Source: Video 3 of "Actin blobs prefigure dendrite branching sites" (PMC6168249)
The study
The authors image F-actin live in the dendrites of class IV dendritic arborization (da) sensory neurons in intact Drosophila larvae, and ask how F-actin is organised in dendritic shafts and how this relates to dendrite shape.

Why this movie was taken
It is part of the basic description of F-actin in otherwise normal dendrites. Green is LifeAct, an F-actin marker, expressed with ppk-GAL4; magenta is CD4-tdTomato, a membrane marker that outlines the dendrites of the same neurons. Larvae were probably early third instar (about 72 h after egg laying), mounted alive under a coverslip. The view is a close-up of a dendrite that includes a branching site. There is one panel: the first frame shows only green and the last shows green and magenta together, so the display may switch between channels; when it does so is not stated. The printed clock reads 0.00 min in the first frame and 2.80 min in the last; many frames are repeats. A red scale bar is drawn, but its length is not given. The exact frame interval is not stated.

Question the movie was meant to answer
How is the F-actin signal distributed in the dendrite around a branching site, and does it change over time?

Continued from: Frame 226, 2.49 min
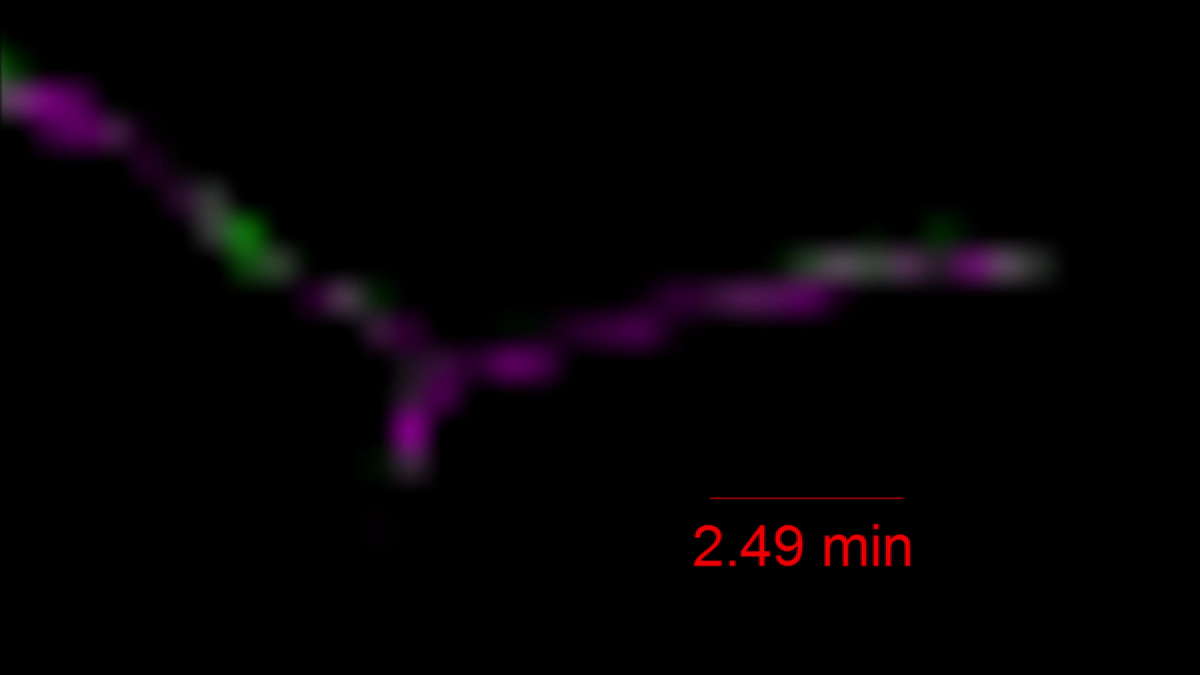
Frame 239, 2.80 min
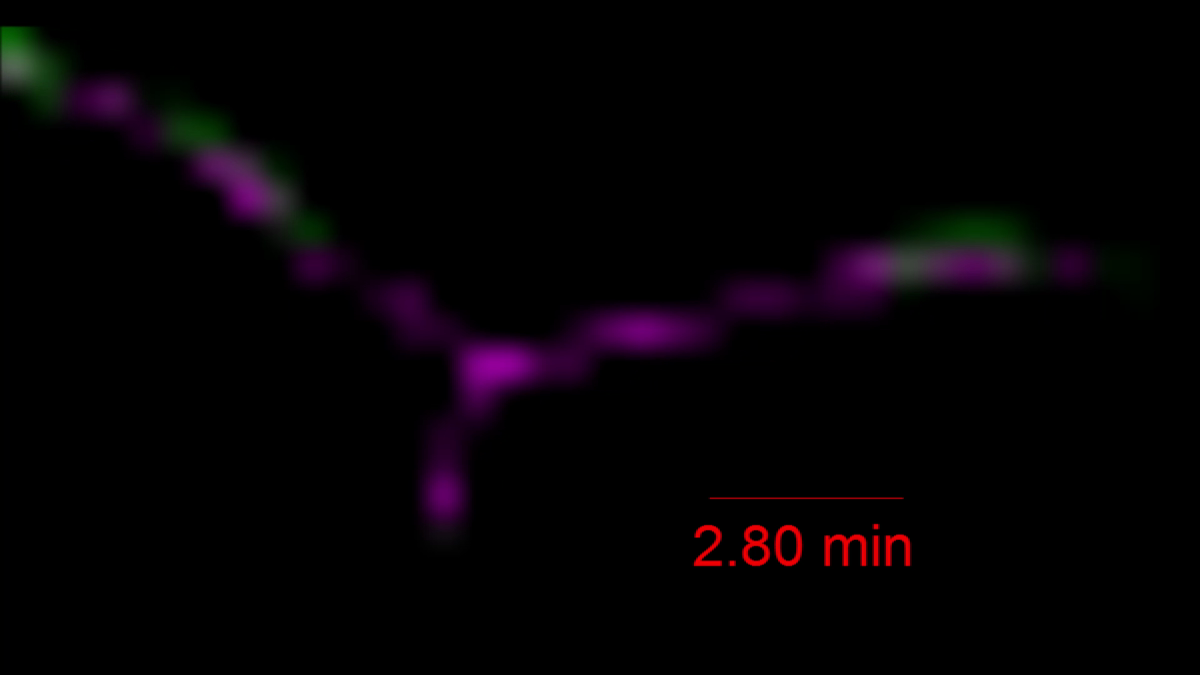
The dendrite swings back close to its earlier position while F-actin becomes undetectable at its junction and almost so in the side branch. The CD4-tdTomato junction, side branch and both main arms return together, so my earlier 2.80 min view that only one side was moving was too narrow; the actin brightening at the opposite arm's far end may simply have been carried back into view.

Measured from the junction, the main LifeAct pool spreads outward and dims, with membrane now bright in its middle. Lost focus or thinning therefore fits poorly, and filament loss in the core with spreading or assembly at its flanks is likelier, though some bleaching could add to the dimming.

In the original arm, LifeAct shortens into an arch offset from the membrane, on the same side as through most of the movie, so channel misalignment probably exaggerates it. The side branch looks longer than 19 seconds ago but reaches only about as far as at 1.25 min, so its membrane has probably come back into focus rather than grown. It holds only a trace of actin.

The junction ends membrane-rich and actin-poor: F-actin here is patchy and mobile or rapidly turning over, without lasting enrichment at the branch point.

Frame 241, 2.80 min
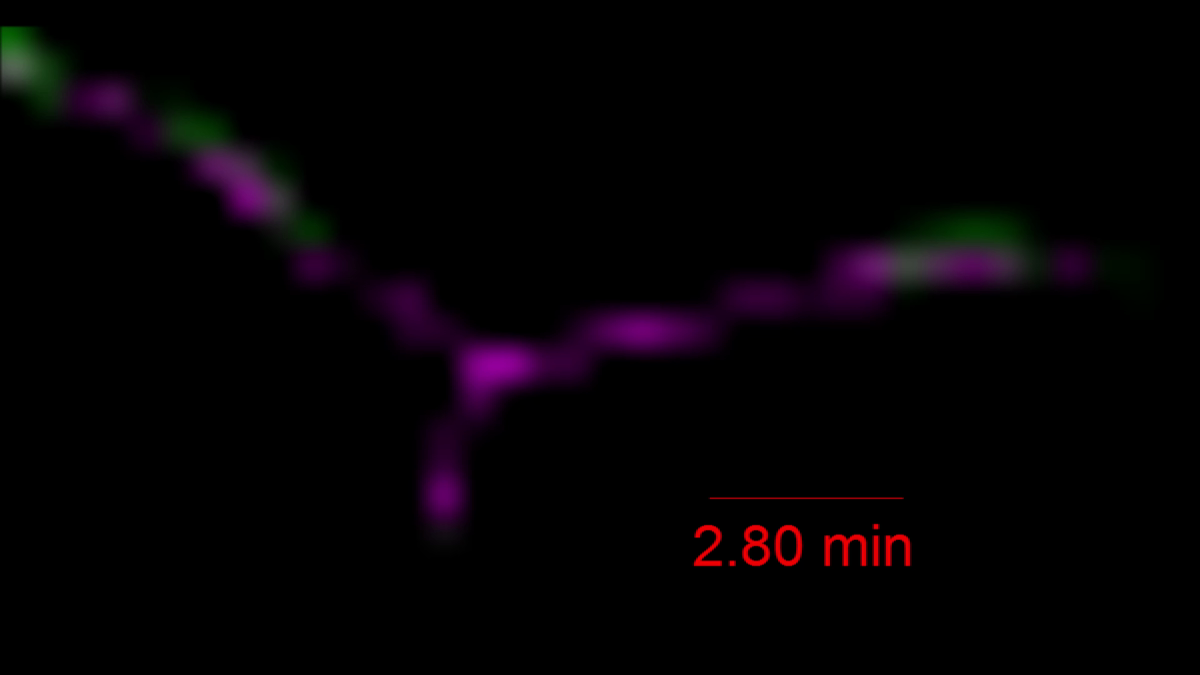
The dendrite has not changed: the clock still reads 2.80 min and both markers match the previous frame, so this is the same moment held on screen. It says nothing about whether F-actin had become stable, and the movie ends with LifeAct in patches on the two main arms, a bare trace at the side branch's tip and none detectable at the CD4-tdTomato-rich junction.

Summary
Class IV da neurons sense harmful stimuli through branched dendrites, whose F-actin (reported here by LifeAct) continually gains and loses subunits. The movie shows about 2.8 min, first with LifeAct alone, then again with the CD4-tdTomato membrane outline.

A three-way branch point is present from the start and keeps its layout, while F-actin changes between every pair of time points, about 19 s apart. At 0.00 min the main pool lies in one arm just beyond the junction. It reaches the junction's edge at 0.31, sits on it at 0.62, is mostly in the opposite arm by 0.93, and keeps moving outward until 2.18. Its centre moves the same way at every step, about 1.6 scale bars in 2.18 min, while the membrane outline shifts by no more than about an eighth of a bar per step. From 0.93 to 2.18 min the low-actin gap ahead of it also moves outward, though a weak bridge crosses it at 0.93 and 1.56. The pool loses about half its LifeAct between 1.25 and 1.56, so filaments were also lost or unbundled on the way. The side branch holds clear F-actin only at 2.49, with traces at 1.56, 1.87 and 2.80. The dendrite moves sideways at 2.49 and swings back at 2.80, so late shifts are less reliable. The pool may have travelled, or assembled ahead while disassembling behind.

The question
The movie answers this partly. F-actin is clearly patchy along both main arms, with low-actin stretches of continuous shaft between patches, and its pattern changes within 19 s. The branch point is not lastingly enriched: the main pool adjoins or occupies it at 0.31–0.93 min, but at 1.56, 1.87 and 2.80 min the junction is membrane-rich with little or no LifeAct. The paired 0.00 and 1.56 min views show this best, because the membrane outline rules out breaks in the dendrite. The movie does not show how F-actin changes (transport or turnover). Steps of about a sixth of the scale bar are at the limit of detail, membrane signal falls by half by the end (bleaching or focus), and a mostly one-sided offset between channels makes weak patches uncertain. It shows one branch point only, although two other recordings from the same study, with LifeAct alone, also show a bright pool or its leading part shifting mainly one way along a shaft over about 3 min.

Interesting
1. The main F-actin pool appears to cross the junction between the main arms and bypass the side branch (0.00–0.93 min). This could mean actin is directed along the main shaft. The displacement is sure; travel of one pool is likely but not shown. Other work describes F-actin blobs that move both ways in these dendrites and pause where new branches then grow (PMC12516318); no new branch is seen here. Photoconverting tagged actin in the pool and imaging every second or two would separate travel from turnover, and would need repeating at many branch points.

2. F-actin peaks often miss membrane peaks, and the membrane-rich junction can be actin-poor. Local assembly control or delivery, rather than shaft thickness, may set the patches. I am moderately sure, given the channel offset. Simultaneous two-channel imaging with a cytosolic volume marker and a second F-actin probe would test it.

3. The existing side branch gains F-actin briefly at 2.49 min, perhaps preparing to grow or change shape. The gain is likely, because the branch was well seen without LifeAct at 0.00 and 1.25 min; its role is a guess, and no outgrowth follows in this movie. Longer, focus-corrected recordings could ask whether such pulses precede growth, and whether reducing Arp2/3 or formins removes them.

